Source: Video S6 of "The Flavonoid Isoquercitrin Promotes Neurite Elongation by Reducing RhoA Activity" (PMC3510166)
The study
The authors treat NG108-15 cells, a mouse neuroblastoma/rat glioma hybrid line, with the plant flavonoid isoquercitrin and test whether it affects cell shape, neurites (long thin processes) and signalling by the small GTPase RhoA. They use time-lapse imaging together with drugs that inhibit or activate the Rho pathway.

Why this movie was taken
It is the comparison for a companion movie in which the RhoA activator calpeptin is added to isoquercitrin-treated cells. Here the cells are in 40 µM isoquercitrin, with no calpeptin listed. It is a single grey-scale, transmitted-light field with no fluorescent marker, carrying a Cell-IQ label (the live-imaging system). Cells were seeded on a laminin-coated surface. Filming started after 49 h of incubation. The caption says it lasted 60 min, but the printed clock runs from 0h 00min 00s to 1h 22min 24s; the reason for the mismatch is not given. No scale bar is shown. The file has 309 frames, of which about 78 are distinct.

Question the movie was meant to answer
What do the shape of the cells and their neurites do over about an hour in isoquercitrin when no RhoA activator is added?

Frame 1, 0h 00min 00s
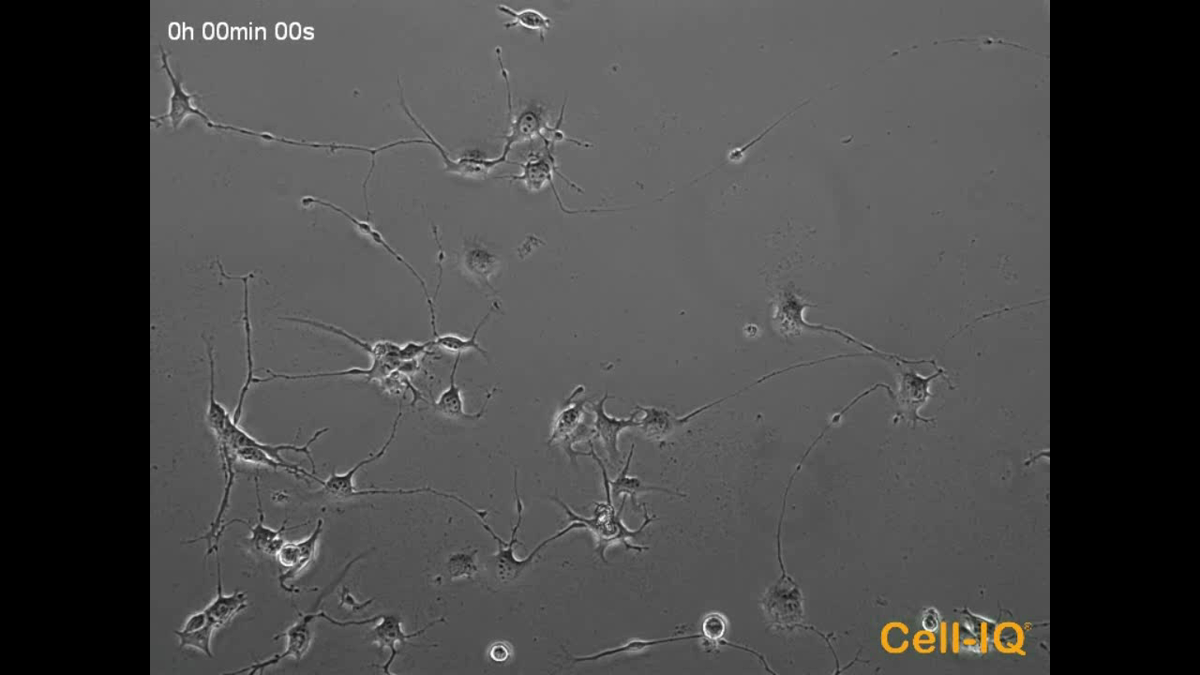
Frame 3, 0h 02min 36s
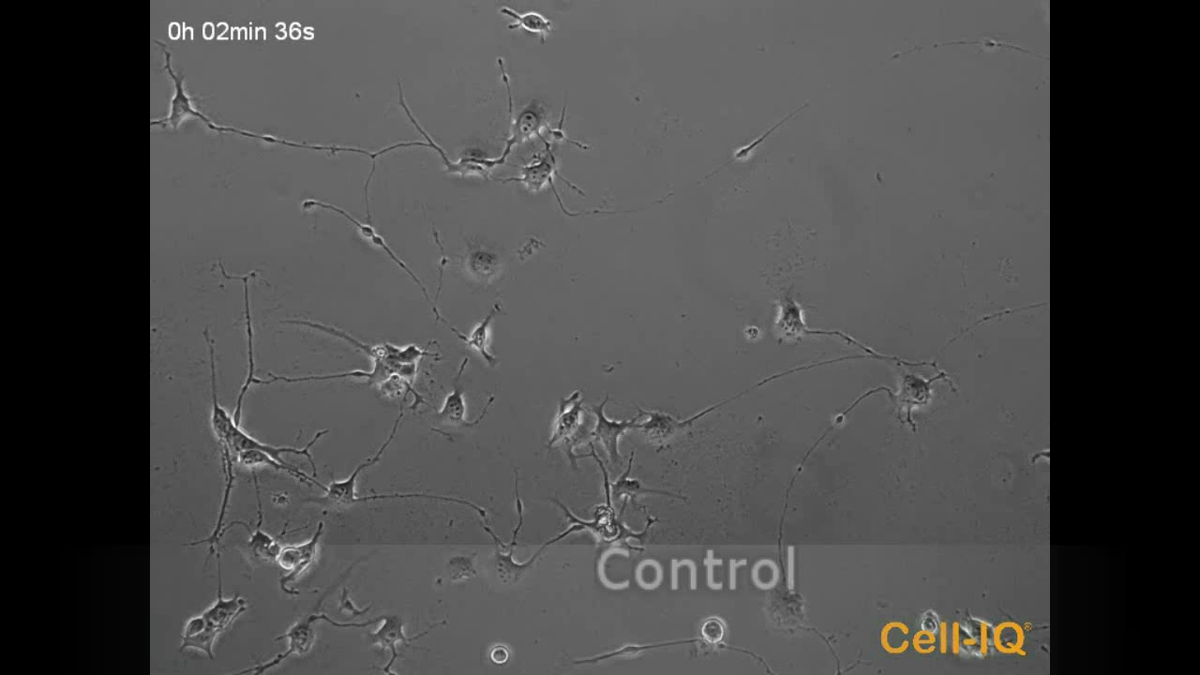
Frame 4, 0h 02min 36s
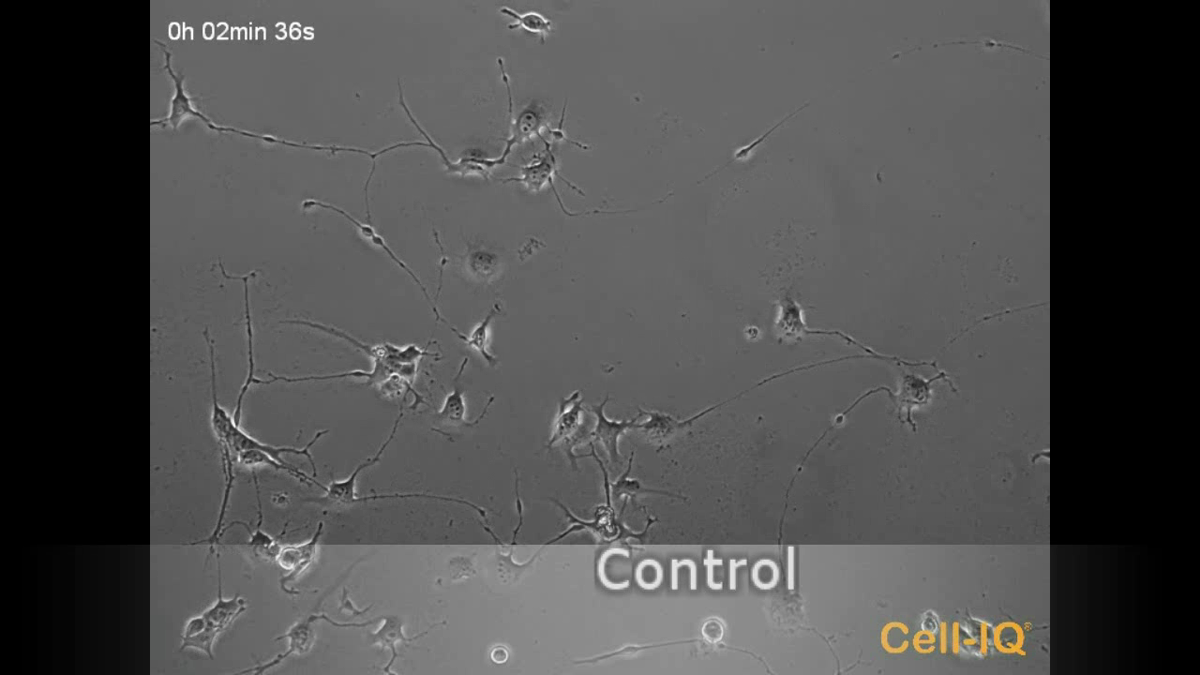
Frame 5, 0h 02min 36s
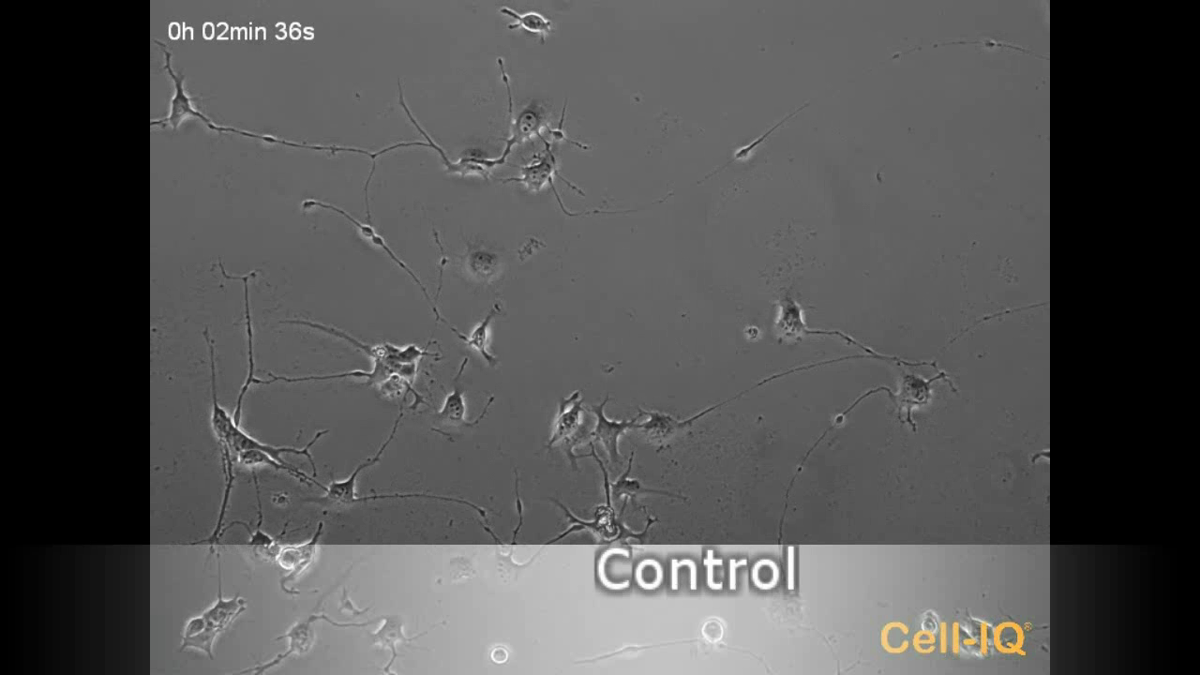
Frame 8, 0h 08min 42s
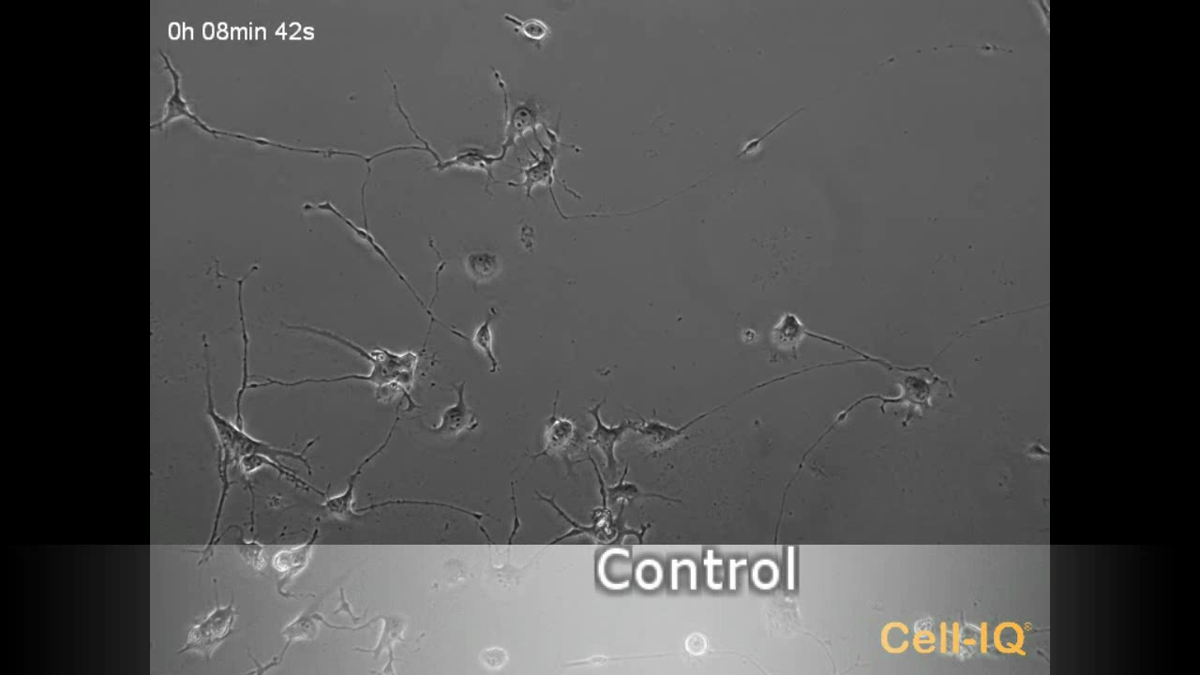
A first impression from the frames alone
The sphere on the neurite moves one way, then reverses after the link on that side fails. Seen: over the first 25 min the sphere shifts by roughly its own diameter toward the cell farther left, while nearby somata and the second sphere stay near their places. The left link is whole at about 35 min and open 98 s later. The sphere then moves the opposite way and continues gradually, passing its starting position by about 56 min. The notes describe only the second half. Inference: this looks like a tug of war between two attachments, with the rounded body as a natural force gauge. The slow continued return suggests active shortening or viscous relaxation on the intact side, not only elastic recoil.

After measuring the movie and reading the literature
Dividing cell moves left, then back, on neurite
One rounded cell between two thin processes moved left for half an hour, turned back at least three time points before its left-hand link visibly parted, and then divided while still attached on the right; what pulled it was not tested.

What came out against the claim comes first. The reader proposed that the sphere reverses after the left link fails. In the only cell that shows this (1 of 1), it reverses before: leftmost at 30.0 min, moving right at 31.6, 33.2 and 34.9 min with the link still visible, gap first seen at 36.5 min. A single velocity change fits at 30.8 min much better than at the gap (rms 1.6 against 4.7 px). Nor could I show the link thinning at the turn; its contrast falls only from 33 min by one measure and not steadily by another. Cutting a link, blocking myosin or measuring force cannot be done on a finished movie, so tug of war remains an inference.

The movement itself is real. After drift correction the cell goes 43 px left, about two diameters, and recrosses its start at about 55 min, while its neighbours stay within 9 px.

The sphere is a cell in mitosis. It is round from the first frame, blebs from about 51 min, becomes two bodies by 63-68 min, and one spreads by 76-82 min, still on the right neurite. Rounded dividing cells hold their surface weakly (search opening), which makes displacement unsurprising.

The best reading, at 0.55, is that the left process tows the cell, their connection gives from about 20 min (separation from a tuft grows from about 7 to 60 px), and a pull from the right wins. In the interval of the break the cell and the tuft make large opposite steps, as if the link had carried tension. The right segment lengthens and then shortens while its outer part keeps its place. The main rival, at 0.3, is that the right neurite begins contracting at about 30 min and breaks the link. The overshoot fits it, and the present data cannot separate the two.

Repeats: 0 of 5 other movies show the sequence. In S7, at the same cadence, 0 of 6 tracked round cells turn back by more than 6 px, though the same tracker finds the S6 cell. S2-S5 are sampled too coarsely; in them, 15 tracks of round cells in S2 and S3 span 4-48 px, mostly in one direction, with or without the drug. Nothing here is tied to isoquercitrin.

The paper uses the movie only for a population length curve (Figure 5). Keeping a process through mitosis is known (PMC5290330), as is axonal contractility (PMC5660205). What is left is one well-tracked example of a dividing cell moved between two processes.

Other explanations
1. A sudden break causes the reversal, as the reader implied. For: fastest step spans the gap. Against: three successive time points of return movement with the link visible. Probability as sole cause 0.08.
2. The right neurite starts to contract (or the cell retracts it in mitosis) at about 30 min, and this pull breaks the left link. For: turn precedes the break; link is not measurably thinner at the turn; overshoot. Against: separation from the tuft already grows from 20 min, while the right side still lengthens. 0.3; cannot be separated from the best explanation without a cut or drug.
3. Stage drift or repeated frames: neighbours do not share the motion, repeats removed. 0.02.
4. Flow or contact with neighbours: one round cell in S2 shifts 48 px beside others. Here nothing touches the cell and the second sphere is still. 0.05.
5. Cytokinesis moving the centroid: only after about 50 min; cannot explain the turn at 30 min.
6. Dying cell: two equal bodies, one spreading afterwards. 0.05 (a question of identity, separate from the causes above).

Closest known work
Nearest: PMC5290330 (opened in passages). Radial glia keep a basal fibre through mitosis, thinned and sometimes nearly invisible, passed to one daughter. Same: a long process kept through division. Differs: tissue; the passages read describe no cell moved by one process and returned on another. What is left as new is only that movement, in one cultured cell.

PMC7619237 (opened in passages): some cells keep interphase shape and protrusions through mitosis. Differs: here the soma rounds fully.

PMC5660205 (opened in passages): axons keep rest tension, straighten within 5 min of slackening, rebuild tension with a time constant of about 7 min. Same: slow shortening after unloading. Differs: Drosophila axons, no mitotic cell; my return track is not a numerical match.

PMC10104879 (search opening only): adherent cells reduce adhesion on entering mitosis. PMC11790904 (search opening only): leading-process tension drives soma movement in migrating neurons.

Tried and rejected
Withdrawn from my first version: "turns as the connection thins"; two contrast measures do not show thinning at the turn. Template drift on fixed points failed, as they sat on frame borders and the logo; replaced. Ring tracking is unusable after about 58 min. Right-neurite tracing failed at 16.9, 18.5 and after 56 min, and its straightness value is not used. Tuft match at 38.2 min is too weak (0.46) and discarded. Exponential against linear return: undecided. Caption letters detected as cells in S4 and S5 were discarded by eye. Further searches found no closer paper.

